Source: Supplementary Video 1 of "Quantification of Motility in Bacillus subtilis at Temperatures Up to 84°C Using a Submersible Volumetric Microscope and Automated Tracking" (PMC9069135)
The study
The authors submerge a digital holographic microscope in a heated water bath, film Bacillus subtilis (type strain ATCC 6051) in a 1 mm deep chamber, and measure swimming using tracking software called HELM.

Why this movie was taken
It is an example of the tracker's output on a 34 ºC data set. No fluorescent marker is used. Left: background-subtracted data with tracks overlaid; magenta tracks are those the software calls motile, cyan those it calls non-motile. Right: Motion History Image, a summary of the whole recording in which each pixel's colour gives the frame of its largest intensity change (colour bar, frames 1 to 876). Top: magenta and cyan traces against frame number; the paper does not explain their vertical axis. Tracking was done on 2D projections through depth. Recordings were made at up to 15 frames/s; the full field is about 365 µm wide. No scale bar or clock in seconds is shown.

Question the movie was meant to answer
Which moving objects does the software detect, what paths do they follow, and how does it classify each one?

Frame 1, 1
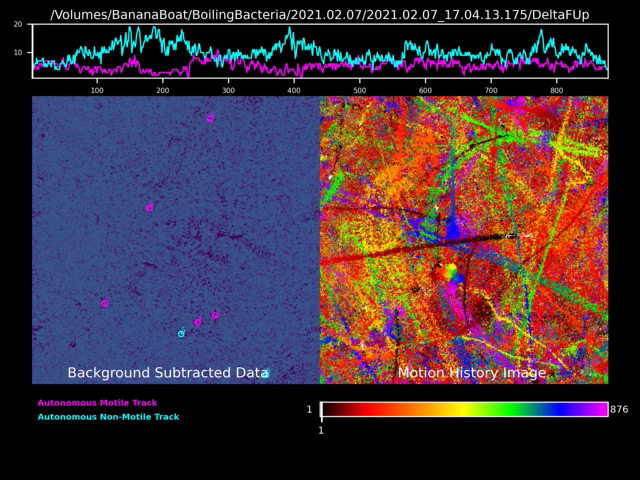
Bacillus subtilis is a rod a few micrometres long that swims with many helical flagella spread over its body. In this species, as known from other work, ion flow through the membrane stators, mainly protons through MotAB, turns each flagellar motor. Counterclockwise rotation gathers the filaments into a bundle that drives a fairly straight run, and motor reversals loosen it so the cell tumbles and reorients. Chemotaxis signalling biases the switch through CheY-P, which promotes running here, opposite to E. coli. Warming generally speeds swimming, through faster motors and thinner water, until heat damages the machinery. At 34 ºC these cells should be within their comfortable range, so the recording tests how well software separates propelled cells from those that merely diffuse or drift.

At the start, the tracker has marked seven objects, five labelled motile and two non-motile, widely scattered as expected of a sparse suspension of free single cells. None has a path yet, so the labels probably draw on each track's later behaviour. The motion history, which summarises the whole recording, already holds long, straight or gently curving trails, consistent with sustained runs, though drift could also draw straight lines. Flagella and tumbles are not resolved.

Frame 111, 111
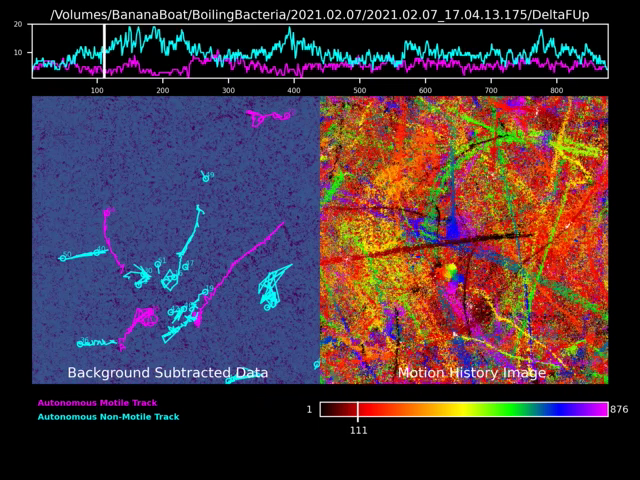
Several cells are now swimming in sustained runs, and reorientation is visible in their paths. The uppermost cell went about 20 µm, turned sharply by roughly 100°, then ran about 145 µm at 35–40 µm/s (if recorded at 15 frames/s) before its track ended, as expected if its bundle loosened in a tumble and re-formed. Two others jittered in place at first, then left on long, gently curving paths, one of them still advancing after averaging nearly 30 µm/s. The pause may be a tumbling or loosely held cell, or swimming along depth that the projection hides.

Motile cells head in different directions, which argues against one bulk flow. Many non-motile tracks stay as jagged knots, consistent with Brownian motion or detection noise. However, a chain of short non-motile tracks crosses mid-field along one line, each starting roughly where the last stopped and following a diffuse dark smudge for about 190 µm at some 27 µm/s. This is probably one poorly focused swimmer, repeatedly lost and re-detected, so fragmentation hides its run from the classifier. Another non-motile track leaves its knot nearly straight. Labels stay fixed as paths grow, supporting whole-track classification.

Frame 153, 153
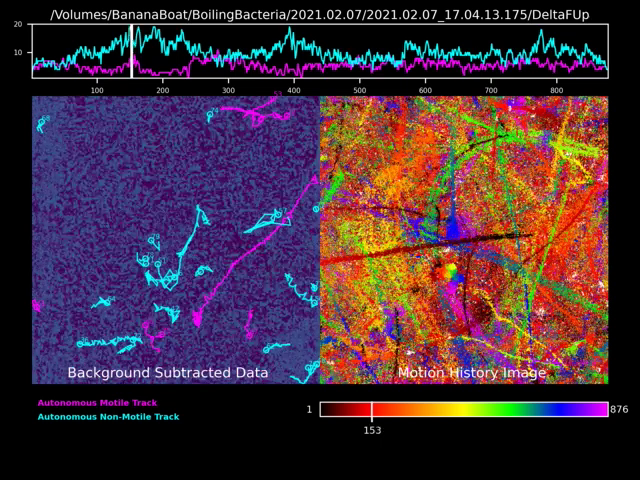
The swimmer in the long diagonal run keeps its propulsion going, covering about 70 µm to the field's edge (roughly 25 µm/s if recorded at 15 frames/s). Early in the interval it slows and its path wobbles, then it speeds up on a steeper heading. A shallow tumble, with the flagellar bundle only partly loosened, could do this, but so could a change in depth. The cell that left its tangled knot swims on to the lower border, where its track ends, probably because it left the view.

One "non-motile" object climbs almost straight for about 60 µm in under 3 s, as fast as that swimmer. Diffusion would move such a cell only a few micrometres, and neighbouring tracks do not follow it, so it is probably a misclassified swimmer.

Short non-motile tracks gather through the interval, many in one central patch. Most began while the background was clear, and the strong grain is a brief flash at the end, so grain does not explain them. One poorly focused cell may be giving several detections.

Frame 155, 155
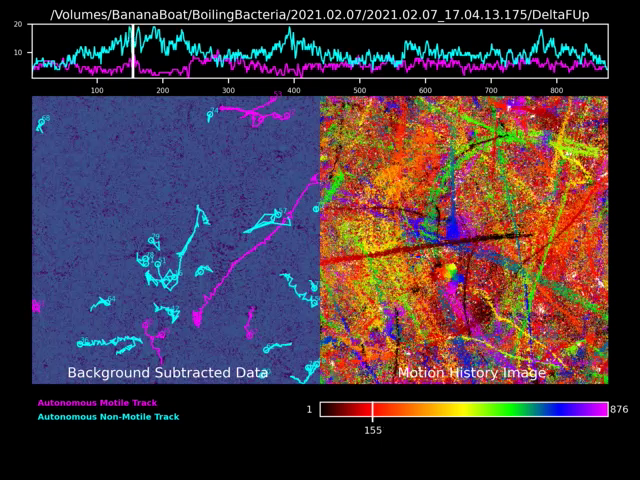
Little biology can happen in two frames: at 15 frames/s this is about 0.13 s, in which a cell running at 25 µm/s advances only about 3 µm, roughly a body length. Most paths are accordingly almost unchanged, and no new run or tumble can be read from them. The diagonal swimmer's path already ended at the field's edge.

The exception is a motile track near the lower border, which gains about 20 µm downward. That would mean around 150 µm/s, well above the few tens of µm/s usually reported for *B. subtilis* (about 19 µm/s in liquid in one study [PMC7298715]), so the tracker has probably linked separate detections rather than followed one flagellar run.

The grain across the whole background fades abruptly, too fast and too uniformly to come from cells, so it was probably an imaging disturbance. The short tracks already present persist unchanged, so the flash neither made nor removed them.

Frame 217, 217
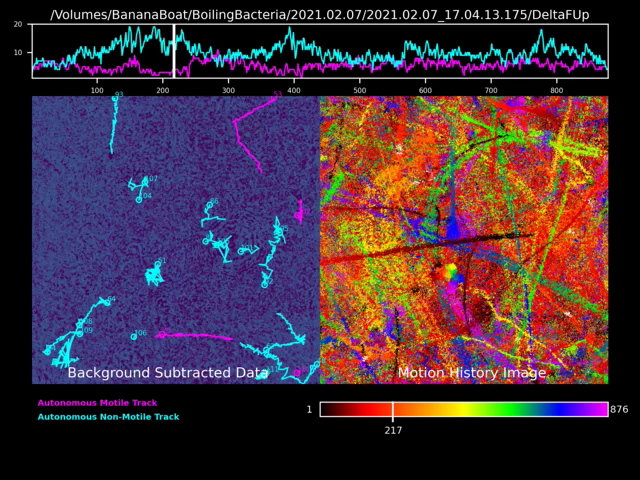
Two cells now swim in clear runs at similar speeds, as expected if their flagellar bundles stay well formed. Near the lower border, a cell crosses about 70 µm almost straight at roughly 20 µm/s, assuming 15 frames/s, and bends only slightly at the end. The other enters from the upper border, turns by about 90° and resumes at 20–25 µm/s. The turn is quick, so it was probably a brief tumble: some motors reverse, the bundle loosens, and it re-forms pointing elsewhere.

A "non-motile" object also descends from the upper border almost straight, at over 20 µm/s. Diffusion cannot do this, and neighbours do not share its course, so it is probably another missed swimmer.

Nearby, concentric fringes, probably diffraction from an out-of-focus cell, coincide with crisscrossing non-motile tracks. The tracker may be jumping between fringes, so one cell could produce several labels. One compact knot persists, consistent with a confined or merely jiggling cell.

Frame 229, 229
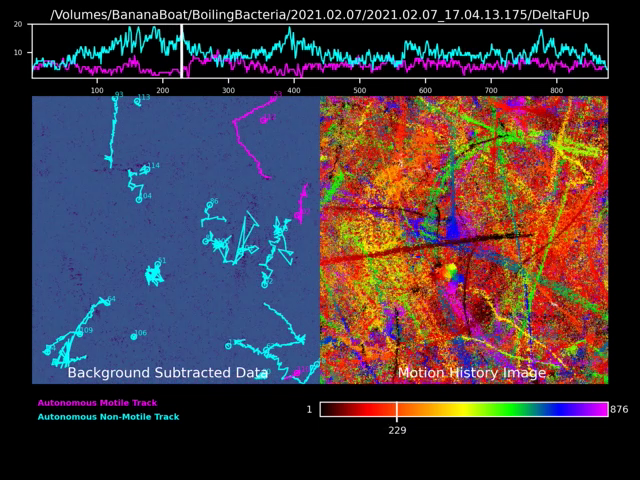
Several cells keep swimming during this roughly 0.8 s (at 15 frames/s), and two change pace. The cell that had turned by about 90° slows to around 10 µm/s, then speeds up on a heading bent toward the side. This fits a partial loosening and re-forming of its flagellar bundle, though motion in depth could look similar. Near the side border, a motile cell that had mostly jittered now climbs about 20 µm, so it has probably begun a run.

Two "non-motile" objects also behave like swimmers: one rises steadily from the lower corner at about 25 µm/s, while the descending one wobbles sideways, then continues down. Their opposite directions argue against shared flow.

In the centre, a track leaps back and forth by about 50 µm within two frames, far too fast for flagella, strengthening the fringe-jumping explanation. The compact knot stays put. The long horizontal run disappears well inside the field, so its cell was probably lost from detection, perhaps by changing depth, rather than shown to stop.

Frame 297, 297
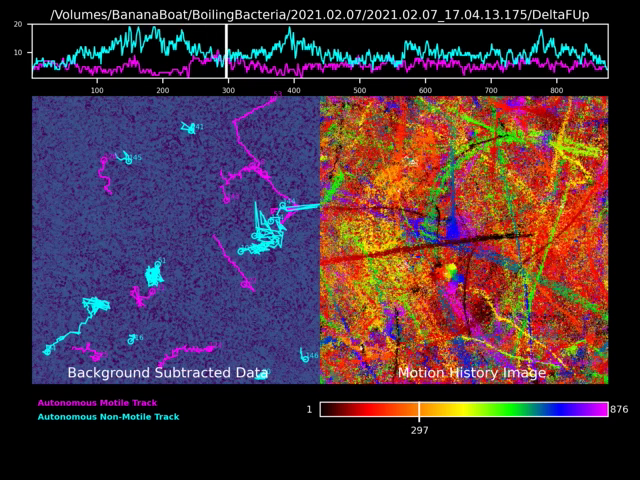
Several cells switch between running and near-stationary states over about 4.5 s (assuming 15 frames/s). Right of centre, one cell jitters for about a second, then runs almost straight toward the upper border at 20–25 µm/s, as expected if its flagellar bundle formed and then held.

The cell that had turned by about 90° seems to pause, then continues toward the side border near its earlier heading. Another motile track branches off at the pause, so two cells may have met or the tracker may have swapped identities.

The descending "non-motile" object keeps up roughly 25 µm/s for about 3 s before its track ends mid-field, again supporting a missed swimmer. The one rising from the lower corner instead stalls and jiggles, perhaps tumbling, stuck or lost to noise.

Some short motile tracks, like that beside the unchanged compact knot, merely wander, so false positives are possible too. Background grain returns, and jumps among central fringes remain untrustworthy as swimming.

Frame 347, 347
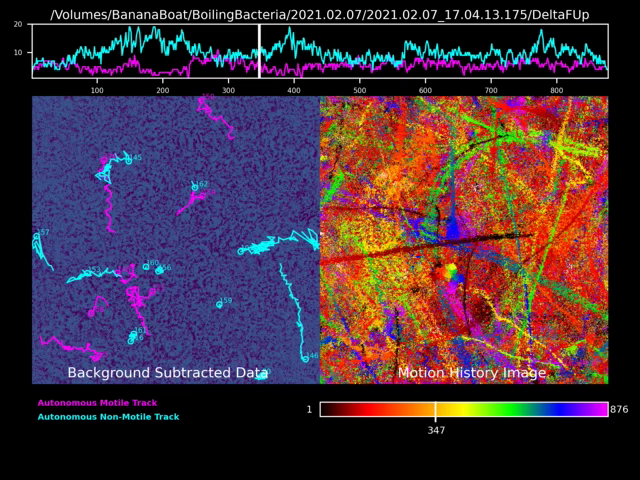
Several cells gain or lose propulsion over about 3.3 s (assuming 15 frames/s). Below the former compact knot, a cell that had jittered in one spot leaves it almost straight, at roughly 30 µm/s over the last second, as expected if its flagellar bundle came together. The cell running toward the upper border does the reverse: it slows and wobbles before its track ends beside a newer motile one, so it may have tumbled or been reassigned.

Near the upper side, another cell keeps swimming at about 15 µm/s along a regularly wavy path, possibly a helical course from its body wobbling against the bundle.

One "non-motile" object climbs from the lower border for over 100 µm at about 30 µm/s, again much too far for diffusion.

The compact knot's track vanishes, but new short tracks appear in the same place, so that object was probably re-detected rather than freed. Most tangled fringe tracks also end.

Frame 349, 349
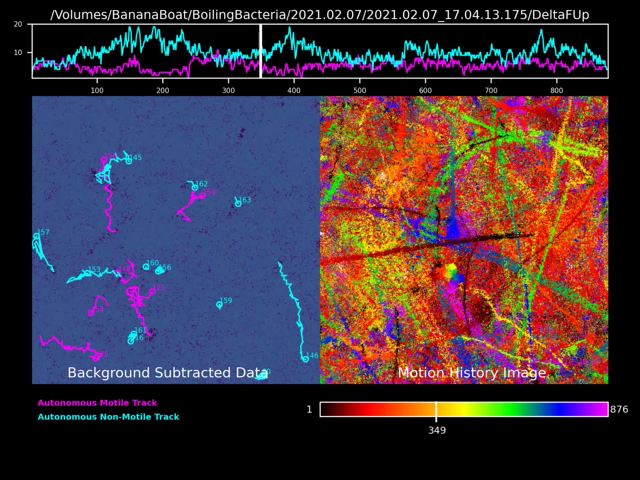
The swimmers have time for only about a body length of travel, since two frames last roughly 0.13 s at 15 frames/s. The cell that left the jittered spot and the climbing "non-motile" object each gain about 3–4 µm along their existing headings. That fits roughly 25–30 µm/s, so their flagellar bundles are probably still driving the same runs, and the climber still looks misclassified.

A motile track near the centre instead turns back sharply by about 20 µm. No tumble can move a cell that fast, so this is probably a linking error.

The motile track from the upper border and the long tangled one at the side disappear just as a brief flash of background grain clears, but one coincidence does not show that the grain ended them. A compact dark spot remains where the motile track stopped, so its cell is probably still present but no longer linked. These endings therefore do not show cells stopping.

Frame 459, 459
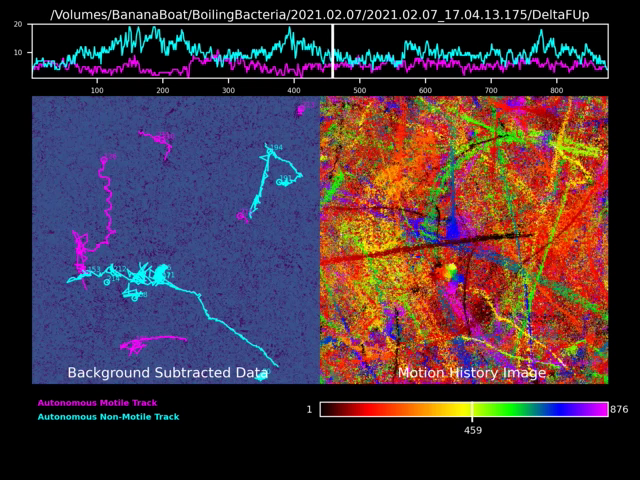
Strong propulsion is now clearest in cells the software calls non-motile. The climber, over about 6 s (assuming 15 frames/s), holds roughly 30–35 µm/s while its path bends smoothly aside, then its track ends inside the field, where it meets another non-motile track. Another crosses downward at a similar speed to the lower border, probably leaving the view. A third heads diagonally away from the compact knot, covering about 180 µm in some 5 s. Their directions differ, ruling out one uniform flow, and such distances far exceed diffusion, so their flagellar bundles probably stay formed.

The compact knot remains behind, so the diagonal swimmer probably passed it rather than broke free; its path may continue the track approaching from the side, though tracks overlap there.

The wavy swimmer does the opposite: it slows, turns sharply, then jitters with little net progress, consistent with repeated tumbling, swimming along depth, or tracking noise. The motile cell that left its jittered spot earlier reaches the lower border. A different motile cell, jittering near that border, then begins a sideways run at about 20 µm/s.

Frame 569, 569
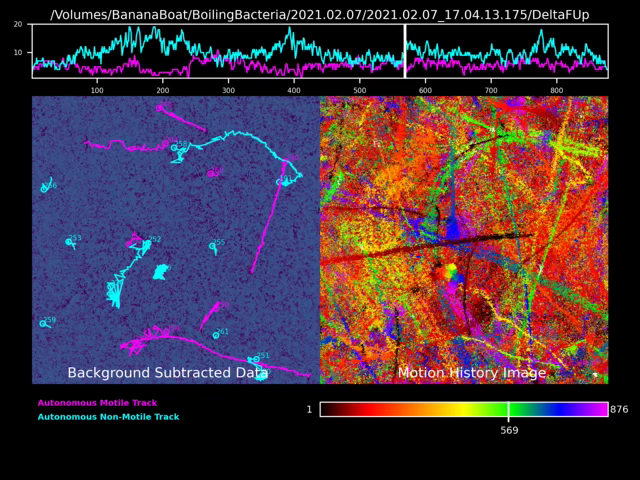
Several cells hold their propulsion for seconds while others lose or regain it. Near the lower border, the cell that began a sideways run late in the last interval covers another 160 µm or so along a gently bending path, at a steady 22 µm/s (assuming 15 frames/s). So smooth a course suggests its flagellar bundle stays formed, with no obvious tumble. Another motile cell, near the opposite side, descends almost straight for about 150 µm at 25–30 µm/s, and a third crosses the upper field at about 35 µm/s.

One "non-motile" object that had jittered near the side border sweeps along a wide arc at about 30 µm/s, then slows and wobbles, so it is probably another missed swimmer. Slowing may mean its bundle loosened, but a depth change or poor tracking could look alike. A motile cell near the centre likewise zigzags diagonally, then stalls in a tangle before its track ends. The formerly wavy swimmer does the reverse, leaving its jitter for about 50 µm before its track is lost.

The compact knot stays put after the surrounding tangles vanish, consistent with a stuck or non-swimming object.

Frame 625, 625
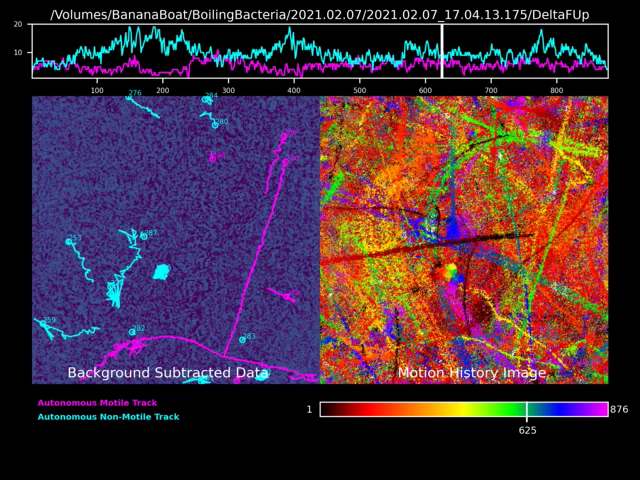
Two cells keep up steady propulsion while a third regains it. The cell descending near the side swims another 110 µm or so, almost straight at about 30 µm/s (assuming 15 frames/s), with no visible tumble, so its flagellar bundle probably stays formed. A newer motile cell takes a nearly parallel but wavier course at up to 28 µm/s, then slows. Such similar headings alone could suggest drift, but a motile cell with a dark smudge at its tip comes in from the same side at about 20 µm/s on a different heading, so one uniform flow cannot explain them.

The "non-motile" arc swimmer, which had slowed and wobbled, resumes and covers about 50 µm in 2 s before slowing again. Its bundle probably loosened only briefly. Its track ends beside the central tangle, where fringes make identities unreliable.

Two other "non-motile" objects near the opposite side advance about 55–70 µm along different, jagged paths, too far for diffusion, so they may be slower swimmers. The compact knot stays put.

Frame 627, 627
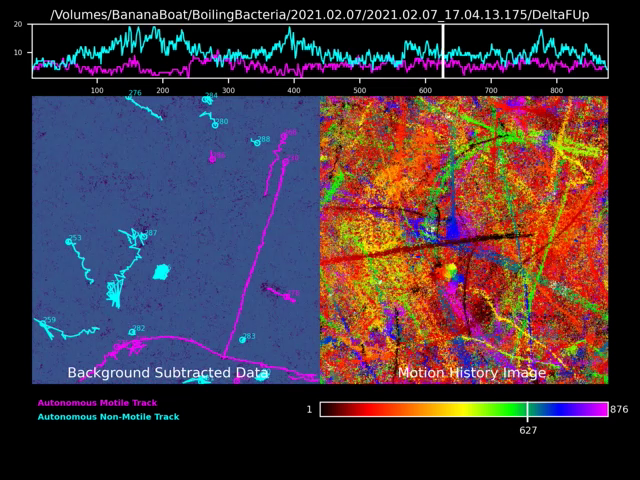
The swimmers get only about 0.13 s here (at 15 frames/s), enough for roughly a body length of travel, so no new run or tumble can be read. Two "non-motile" objects, the one heading diagonally from the upper border and the one descending near the side, each extend their existing courses by about 3–4 µm. That fits roughly 20–30 µm/s and probably continued flagellar propulsion, but over two frames it is close to the localisation error. The long straight run does not visibly lengthen, and the compact knot stays put.

The grain drops abruptly again. A dark smudge now stands out at the leading end of the short diagonal motile track near the side, which supports a real cell there. Diffuse dark specks also remain around the central tangle, consistent with an out-of-focus object whose fringes confuse linking. A new short "non-motile" hook in the upper field has no clear matching spot, so it may be noise.

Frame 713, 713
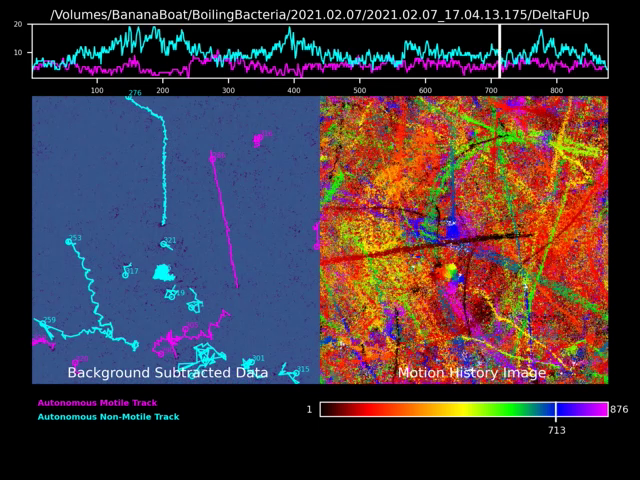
Four cells swim strongly over about 5.7 s (assuming 15 frames/s). A motile cell that had only jittered in the upper field now runs nearly straight downward for about 160 µm, first at around 35 µm/s, then about 25, with no visible tumble. Its flagellar bundle probably formed and then held while its drive, or its tilt in depth, changed. Another motile cell climbs the other way along a wavy path at about 35 µm/s until its track ends mid-field, arguing against shared drift.

The cell that came in from the side keeps swimming, although its motile track vanishes. A dark smudge continues along the same heading to the centre at roughly 20–25 µm/s, carrying a relay of short "non-motile" tracks. One cell therefore seems to receive both labels, because lost detection breaks its run into short pieces.

The "non-motile" object from the upper border bends downward and covers about 130 µm, too far for diffusion, then slows to roughly 12–15 µm/s. Its bundle may be loosening. The smooth bend looks less like a full tumble than gradual steering.

The two jagged "non-motile" tracks near the opposite side creep on at roughly 10 µm/s, perhaps weak swimmers. The compact knot barely shifts.

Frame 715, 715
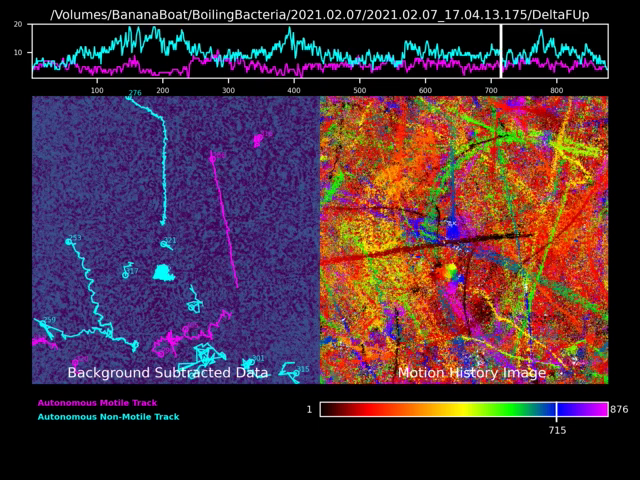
The swimmers have only about 0.13 s here (at 15 frames/s), enough for a running cell to cover roughly a body length, so no new run or tumble can be read. The motile cell on the long downward run should have gained about 3–4 µm at its recent pace, yet its path does not visibly lengthen. Background grain returns abruptly across the field and could hide a small cell for a frame or two, so a missed detection is more likely than a sudden loss of propulsion.

The "non-motile" object from the upper border only wobbles at its tip. That fits its earlier slowing and a possibly loosening flagellar bundle, but the wobble is close to localisation error. A dark spot sat at its tip just before the grain rose, supporting a real cell there.

A short track beside the compact knot and a motile one at the side border disappear, which does not show cells stopping. The knot itself stays put.

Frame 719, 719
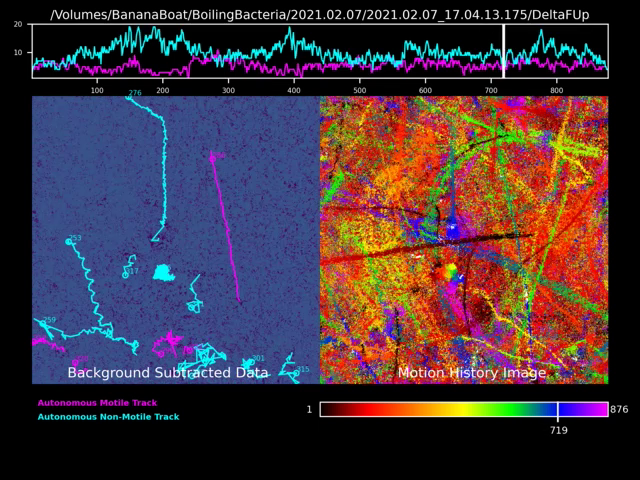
The motile cell on the long downward run is still swimming. Its path gains about 16–20 µm along the same heading, and a dark spot sits at its tip as the grain fades. Taken over these four frames (about 0.27 s at 15 frames/s), that would be 60–75 µm/s, about twice its earlier pace. The path had stalled while the background was grainy, so most of the gain is probably the tracker catching up rather than a burst of flagellar drive. This supports a missed detection at clock 715, with the bundle intact throughout.

The "non-motile" object from the upper border instead jumps about 24 µm diagonally within two frames, then shifts sideways. No run or tumble is that fast. It lands on diffuse dark texture just past a short track that now disappears, the last in the chain left by the cell crossing from the side. The tracker has probably swapped to that crossing swimmer, though jumping between fringes is also possible, so this is not evidence of reorientation.

Several short tracks and a jagged motile one also disappear, which does not show cells stopping. The compact knot stays put.

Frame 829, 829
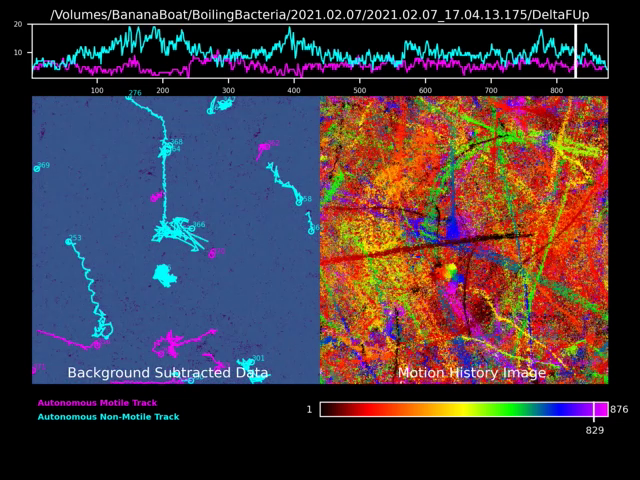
Motile cells keep swimming in different directions over about 7.3 s (at 15 frames/s). The long downward runner holds about 26 µm/s for another 2.5 s, with almost no bend, so its flagellar bundle probably stays formed. Its track then stalls beside a knot near the lower border, so the cell may have stopped, changed depth or been lost among neighbouring detections. The fastest cell starts right of centre and runs about 85 µm diagonally toward the side at some 45 µm/s before its track ends near the border. Another climbs about 140 µm near that border at roughly 25 µm/s, again arguing against shared flow.

Near the lower border, a motile-labelled tangle sends out a diagonal path at roughly 15 µm/s that soon slows, perhaps a weak or brief run. One "non-motile" object covers about 80 µm near the upper border in roughly 3 s, too far for diffusion.

The "non-motile" object from the upper border makes no further run; its path ends in a growing tangle, consistent with lost propulsion, a depth change, fringe-jumping or confusion with the cell that crossed there. The jagged track on the opposite side also curls into a knot. The compact knot stays near its place.

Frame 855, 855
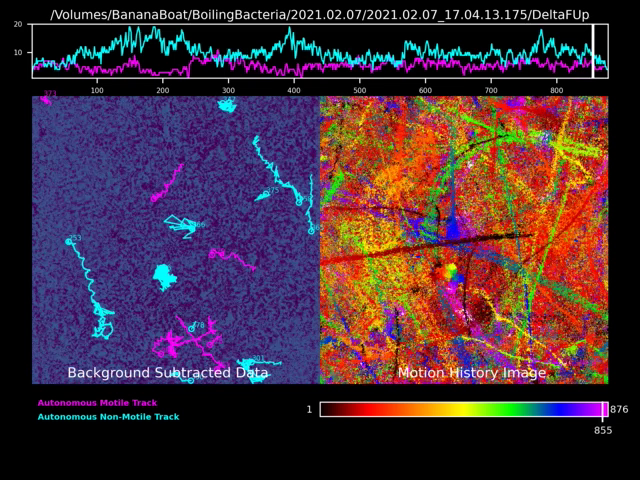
Three motile-labelled cells now run in different directions over about 1.7 s (assuming 15 frames/s), so shared flow cannot be moving them. One right of centre leaves its jittered spot and swims sideways at about 30–35 µm/s. Another, left of centre, climbs diagonally at about 25 µm/s. A third heads inward from the lower border at roughly 35 µm/s, although it crosses the motile tangle, where identities could be swapped. In the first two, net progress after jitter fits a flagellar bundle coming together and driving a run; their small kinks may be body wobble or localisation error.

Two "non-motile" objects near the side border also advance about 40–50 µm, mostly upward, too far for diffusion, so they are probably missed swimmers.

The long track from the upper border vanishes with much of its central tangle, while a smaller fringe-like zigzag persists, so this does not show a cell departing. The compact knot stays put. Grain appears in brief flashes, including at the end, too fast and uniform to reflect cells.

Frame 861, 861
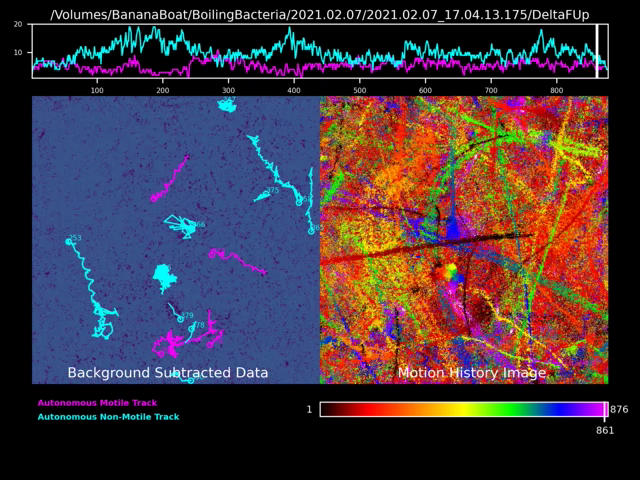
The same swimmers keep their propulsion over about 0.4 s (at 15 frames/s), and nothing in this interval looks like a tumble. The motile cell right of centre gains about 15 µm sideways and the one left of centre about 13 µm diagonally, roughly 30–40 µm/s on unchanged headings, as expected if their flagellar bundles stay formed. A dark spot at the climbing cell's tip supports a real cell there. The two "non-motile" objects near the side also advance about 8–11 µm, one still upward, the other now bending sideways, so they still look like missed swimmers.

The runner from the lower border loses its motile track just beyond the tangle, yet a new "non-motile" track starts near its last position along almost the same course, beside a dark smudge. It is probably the same cell re-detected under another label, rather than one that stopped. The neighbouring short track's sudden downward leap is too fast for swimming. The compact knot stays put as the grain fades.

